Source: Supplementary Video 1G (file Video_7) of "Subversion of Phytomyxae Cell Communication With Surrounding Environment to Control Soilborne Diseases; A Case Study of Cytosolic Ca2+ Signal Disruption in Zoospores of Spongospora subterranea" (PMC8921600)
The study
The authors expose zoospores of S. subterranea, the cause of powdery scab of potato, to compounds that interfere with Ca2+ signalling, and examine swimming, chemotaxis, root attachment and root infection.

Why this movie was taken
It is one of three replicate recordings (G–I) of zoospores in 50 µM LaCl3, a Ca2+ channel blocker; A–C are in deionized water and D–F in 5 µM trifluoperazine. Zoospores were mixed with the solution, rested about 10 min, and placed in a covered chamber about 0.18 mm deep. Single panel, phase contrast, 400×, no fluorescent marker. One zoospore was brought into focus for each recording; no label says which object it is. Zoospores are round to ovoid, about 4.8 µm across, with one short and one long flagellum. Recorded at 59.94 fps; clips for tracking were cut to 30 s, but this file's real duration is not certain. No clock or scale bar.

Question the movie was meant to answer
How do zoospores move, if at all, in 50 µM LaCl3, compared with zoospores in water?

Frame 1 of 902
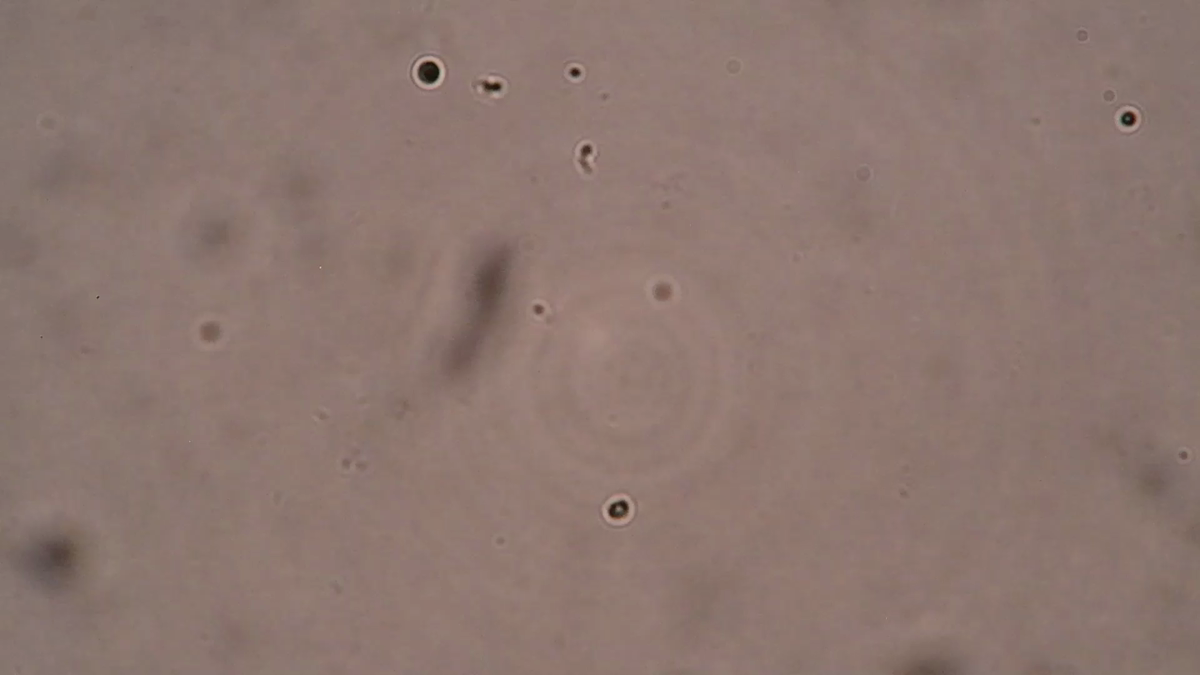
Spongospora subterranea is a plasmodiophorid, an obligate parasite whose zoospore must reach a potato root before its stored energy runs out. The wall-less cell is driven by two unequal flagella. In eukaryotic flagella generally, ATP-powered dynein slides the axonemal microtubules to produce the beat, while Ca2+ adjusts waveform and direction, partly through calmodulin. A swimmer can therefore turn or reorient when Ca2+ enters through membrane channels. La3+ blocks many such channels from outside, so this recording asks whether zoospores still swim without normal Ca2+ entry, and whether they lose propulsion or only steering. These cells have already had about 10 minutes in LaCl3, so any early response has passed.

Several compact, phase-dark bodies with bright halos lie in focus, one below the centre of the field and others nearer its edges; these round to ovoid bodies are plausible zoospores, though cysts or spore debris could look similar. No flagella are resolved on them, which does not show they are absent, because flagella are thin and may be beating fast. The smaller and irregular particles are probably debris, and the larger blurred objects lie out of focus. One still cannot separate swimming from arrest; later frames must show whether any body moves independently of the passive particles.

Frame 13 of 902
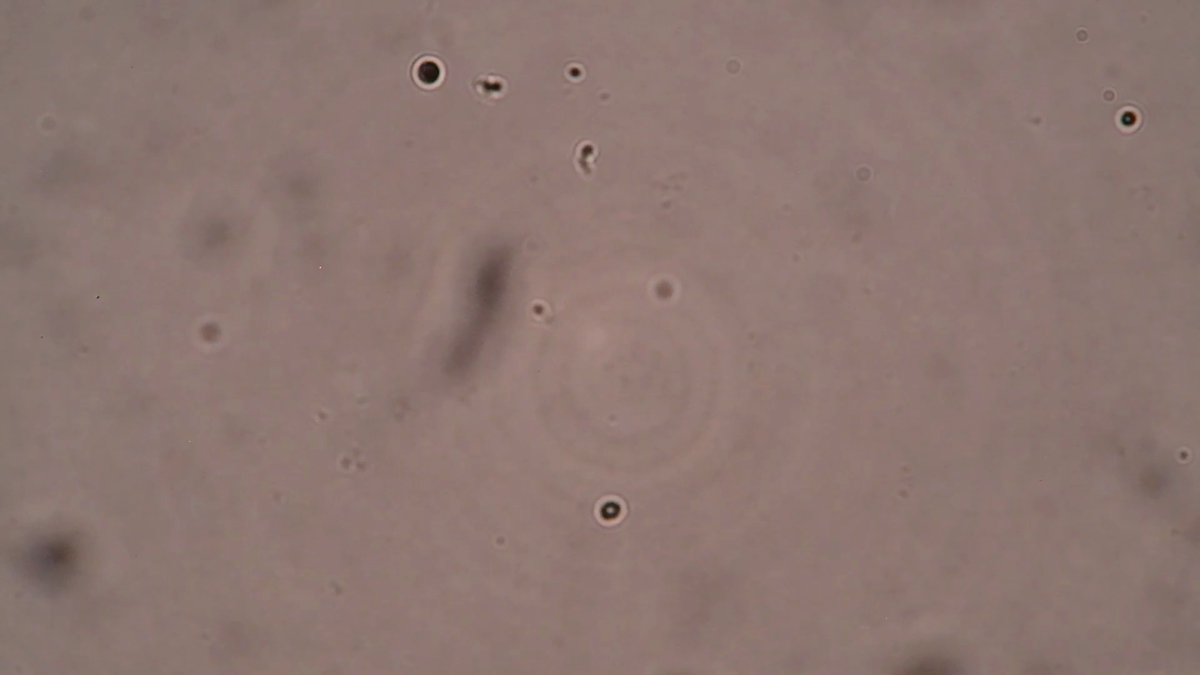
The body below the centre of the field is now best read as a live zoospore with working flagella: it swings round by about half a turn, anticlockwise as viewed. Its oval stands upright, tips to the opposite oblique and comes to rest near its first tilt, so two stills alone would hide the turn. Its centre is carried along a short arc to about 0.4 of a diameter from its start. The other compact in-focus bodies hold their positions, which argues against bulk flow or stage drift. These 12 frames last 0.2 s at the recorded rate, or 0.4 s if the 902 frames span the 30 s clip, which fits the file length better; both values are given from here on. Thermal motion in that time would turn a cell this size only about 4–6 degrees.

Dynein-driven beating is probably still producing force in LaCl3, more as turning than as progress. Altered waveform, poor coordination of the two flagella or partial adhesion could each explain this. The flagella remain unresolved. The motionless bodies could be arrested zoospores, cysts or debris.

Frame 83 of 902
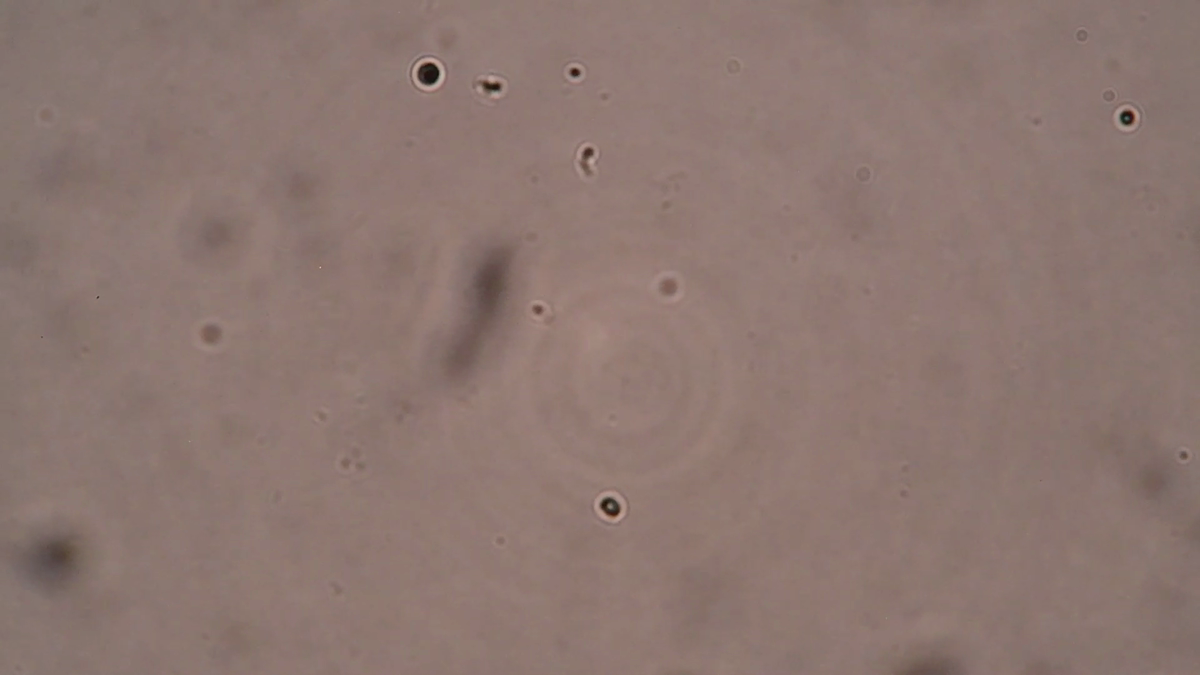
The zoospore goes round and round in the same sense, anticlockwise as viewed, getting nowhere. In 1.2–2.3 s its long axis completes about 1.8 turns, in bursts separated by three short stalls when the oval holds its tilt. Its centre travels round once per body turn, on a circle only about 0.2 of a diameter in radius, so it never strays more than 0.4 of a diameter. The same end of the oval always points outward, so the cell wheels about a point inside its own outline. Thermal rotation would be only about 10–13 degrees, and the neighbouring bodies barely move, so unseen flagella are probably delivering a torque of steady handedness.

That suggests dynein and its ATP supply still work in LaCl3, while the beat fails to become directed thrust. Reduced Ca2+ entry may have disturbed the waveform or the coordination of the two unequal flagella, giving a lopsided push. A cell held to the glass at one spot could show the same wheeling, and no tether is resolved. Without the water recordings, neither effect can be assigned to La3+.

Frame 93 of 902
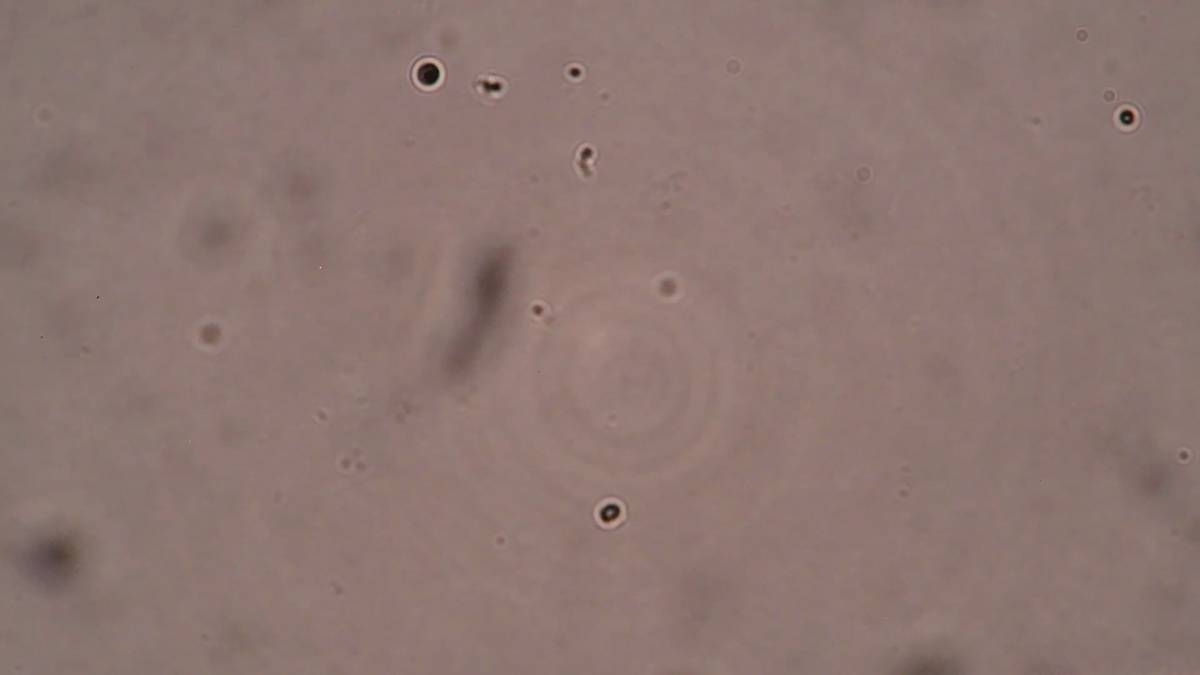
The zoospore carries on wheeling in the same sense after a short stall. Its long axis swings from one oblique tilt through horizontal to the opposite oblique, some 70–75 degrees in 0.17–0.33 s. The centre meanwhile moves by under a third of its diameter, the next piece of the same small circle, while its neighbours stay essentially in place. Thermal rotation in that time would be only 4–5 degrees, so a sustained torque is acting, most plausibly from the unresolved flagella.

In LaCl3, then, this cell still generates force, but it turns far more than it advances. Lopsided beating of the two unequal flagella, perhaps linked to reduced Ca2+ entry, could produce this. So could a cell or flagellum held to the glass close to the body, since the centre keeps circling one point.

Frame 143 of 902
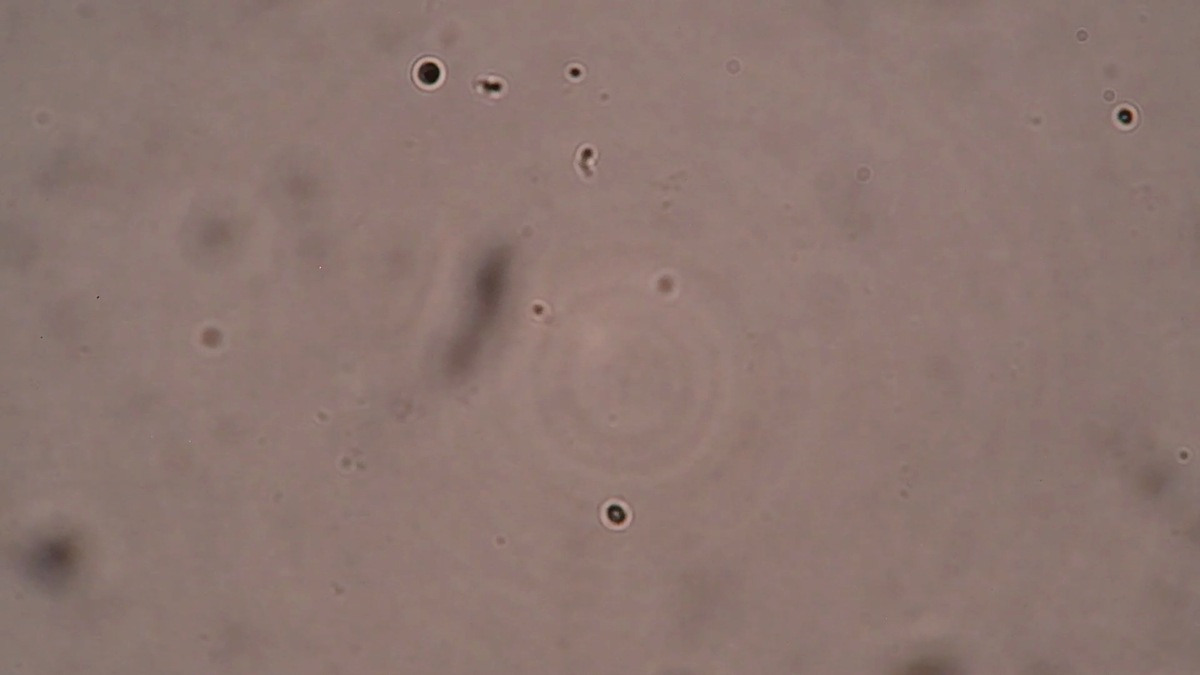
The zoospore reverses: after another 40 degrees of anticlockwise turn it swings back by about 100 degrees, then goes forward again by nearly 160. Over 0.8–1.7 s this leaves it oblique and only about 0.3 of a diameter from its start. During the back-swing the centre retraces the circle it had just followed instead of drawing a new one. Rotations this large far exceed the roughly 8–12 degrees expected thermally.

A pivot that stays put when the rotation reverses favours a cell held near one point over a cell freely swimming in a tight circle, although no attachment is resolved. The back-swing could be a reversed flagellar torque, or elastic recoil when the forward drive lapses. The other compact body near the field's edge shifts only slightly and gives no sign of swimming.

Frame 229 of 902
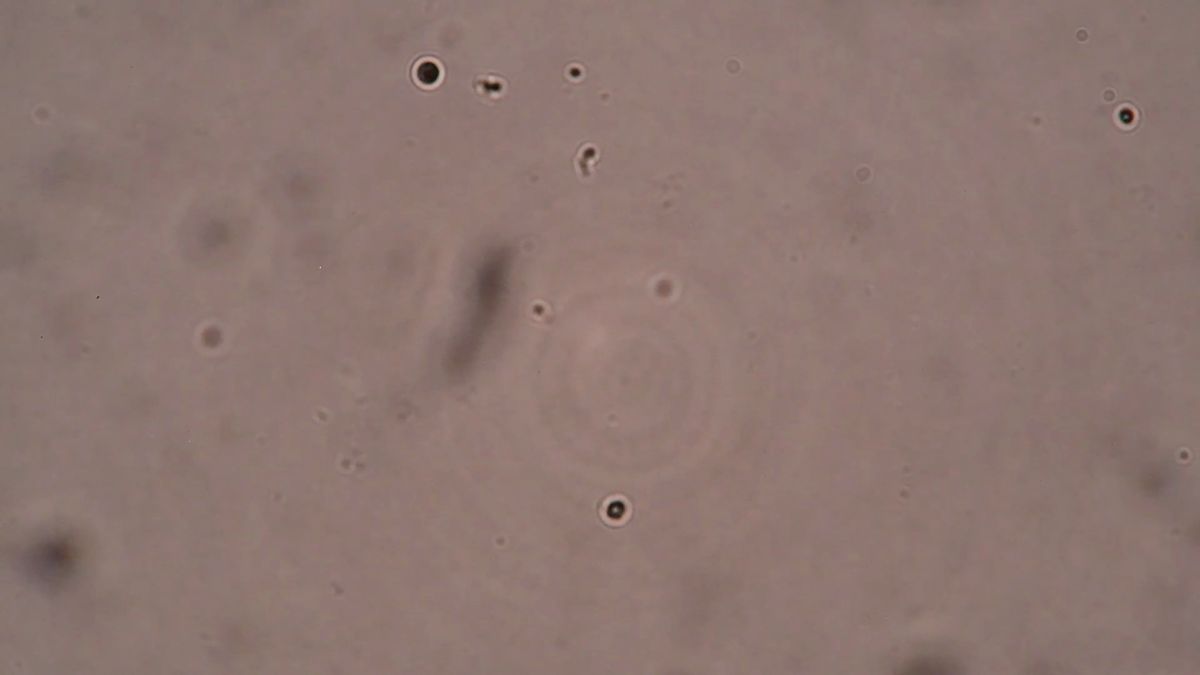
The zoospore swings backward, forward and backward again, so its torque in LaCl3 is strong but not steady. For about the first 0.6–1.1 s it turns slowly back by almost 100 degrees. It then drives forward by about 235 degrees within 0.4–0.9 s, which carries its centre round to nearly half a diameter from its start, well beyond diffusion. It pauses almost upright, slips back by about 75 degrees and has just begun to turn forward again. It ends only about a fifth of a diameter from its start, while the neighbours stay nearly still.

The forward stroke is the faster and longer one, as a flagellar drive of one handedness would make it. The slower back-swings could be elastic recoil against an attachment, or weak reversed beating, perhaps from disturbed Ca2+ control. Every swing follows the same small circle, which keeps a fixed pivot the likelier reason for the confinement.

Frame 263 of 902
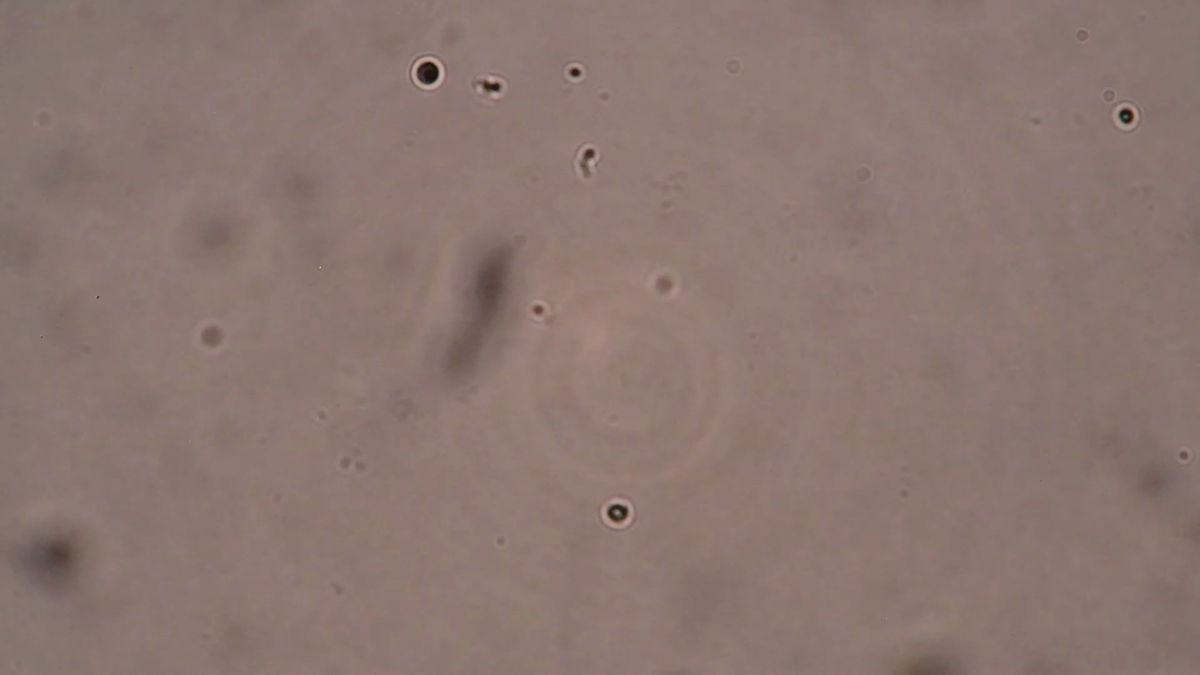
The zoospore resumes its one-way wheeling and makes most of a circuit. After a brief hesitation its long axis turns anticlockwise by about 310 degrees in 0.6–1.1 s, and its centre is carried round a small loop no wider than about 0.4 of a diameter. The cell ends less than a fifth of a diameter from where it began, while the neighbouring bodies stay essentially in place.

The loop and the turn are one movement: the same end of the oval faces outward all the way round. Thermal rotation would be only about 7–9 degrees, so this again points to flagellar torque, applied off-axis or about a point where the cell is held. The renewed drive also shows that the back-swing just before was no loss of power.

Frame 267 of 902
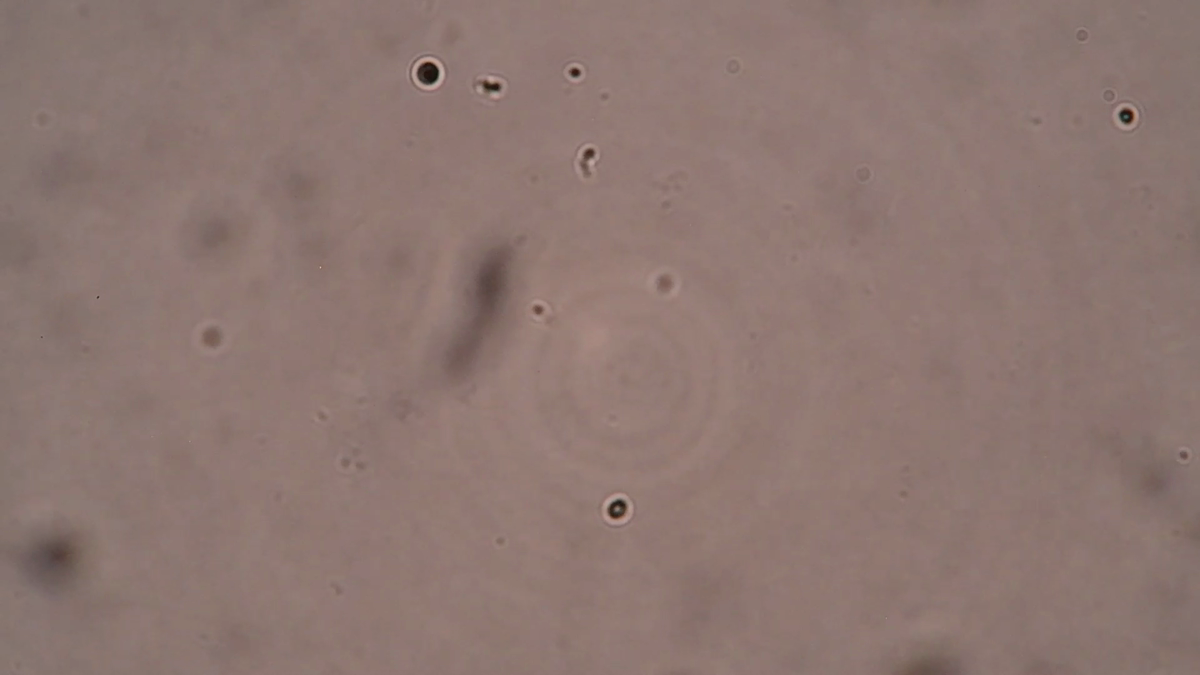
The zoospore keeps turning in the same sense without a break. In only 0.07–0.13 s its body tips about 50 degrees, from a flat oval to a steep oblique one, and its centre moves roughly a sixth of a diameter along its usual small circle. The compact neighbours hold their places, which excludes drift of the field.

Thermal motion would typically give only two or three degrees in that time, so the turn fits continued force from unseen flagella. With this step the cell has almost completed a full circuit since its last back-swing. A step this brief cannot separate lopsided beating in LaCl3 from a cell held near one point.

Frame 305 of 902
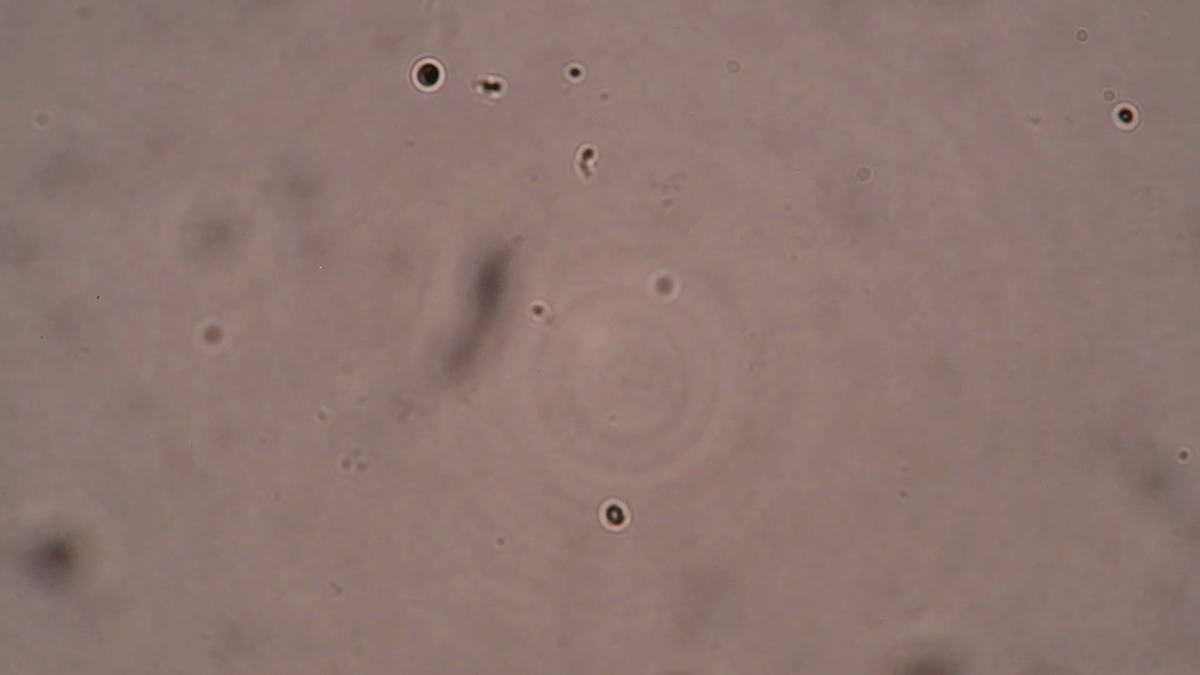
The zoospore wheels on through another two-thirds of a turn, in the same sense but unevenly. Its long axis advances by about 250 degrees in 0.6–1.3 s: quickly to an oblique tilt, slowly there, then in further steps with a short stall between them. Its centre follows round the small circle, reaching about 0.4 of a diameter from its start. The two ends of an oval look alike, but the steps between successive views are small enough to exclude a reversal here. Its neighbours stay put.

Unseen flagella are probably delivering torque in spells, always with the same handedness in this interval. The slow phases could be lapses in an uneven beat in LaCl3, or brief catches against the glass. Turning about a point within the cell's own outline argues against a distant anchor, though a short attachment could still hold it.

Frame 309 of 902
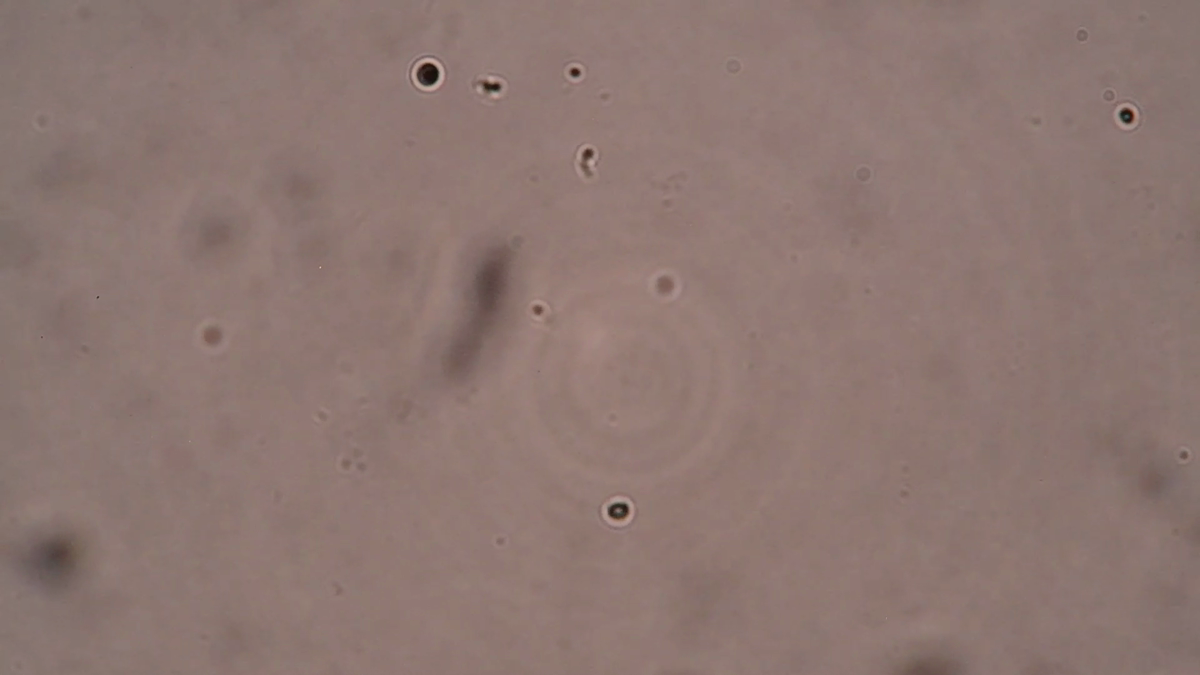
The zoospore is in one of its fastest strokes. In 0.07–0.13 s its long axis swings about 70 degrees in the usual sense, from a steep oblique to just past horizontal, roughly as fast as in the first moments of the recording. Its centre is carried about a quarter of its diameter, the length of arc that such a turn gives on its small circle, while most neighbours stay still and the compact body near the far edge barely shifts.

Thermal motion would give only two or three degrees. A cell this small cannot coast in water, so flagellar force was probably acting during this interval. Turn and advance are one motion here, which fits an off-axis push from the unequal flagella or a pivot about a close attachment. It adds a spurt to the continuing circuit and is not a new steering state in LaCl3.

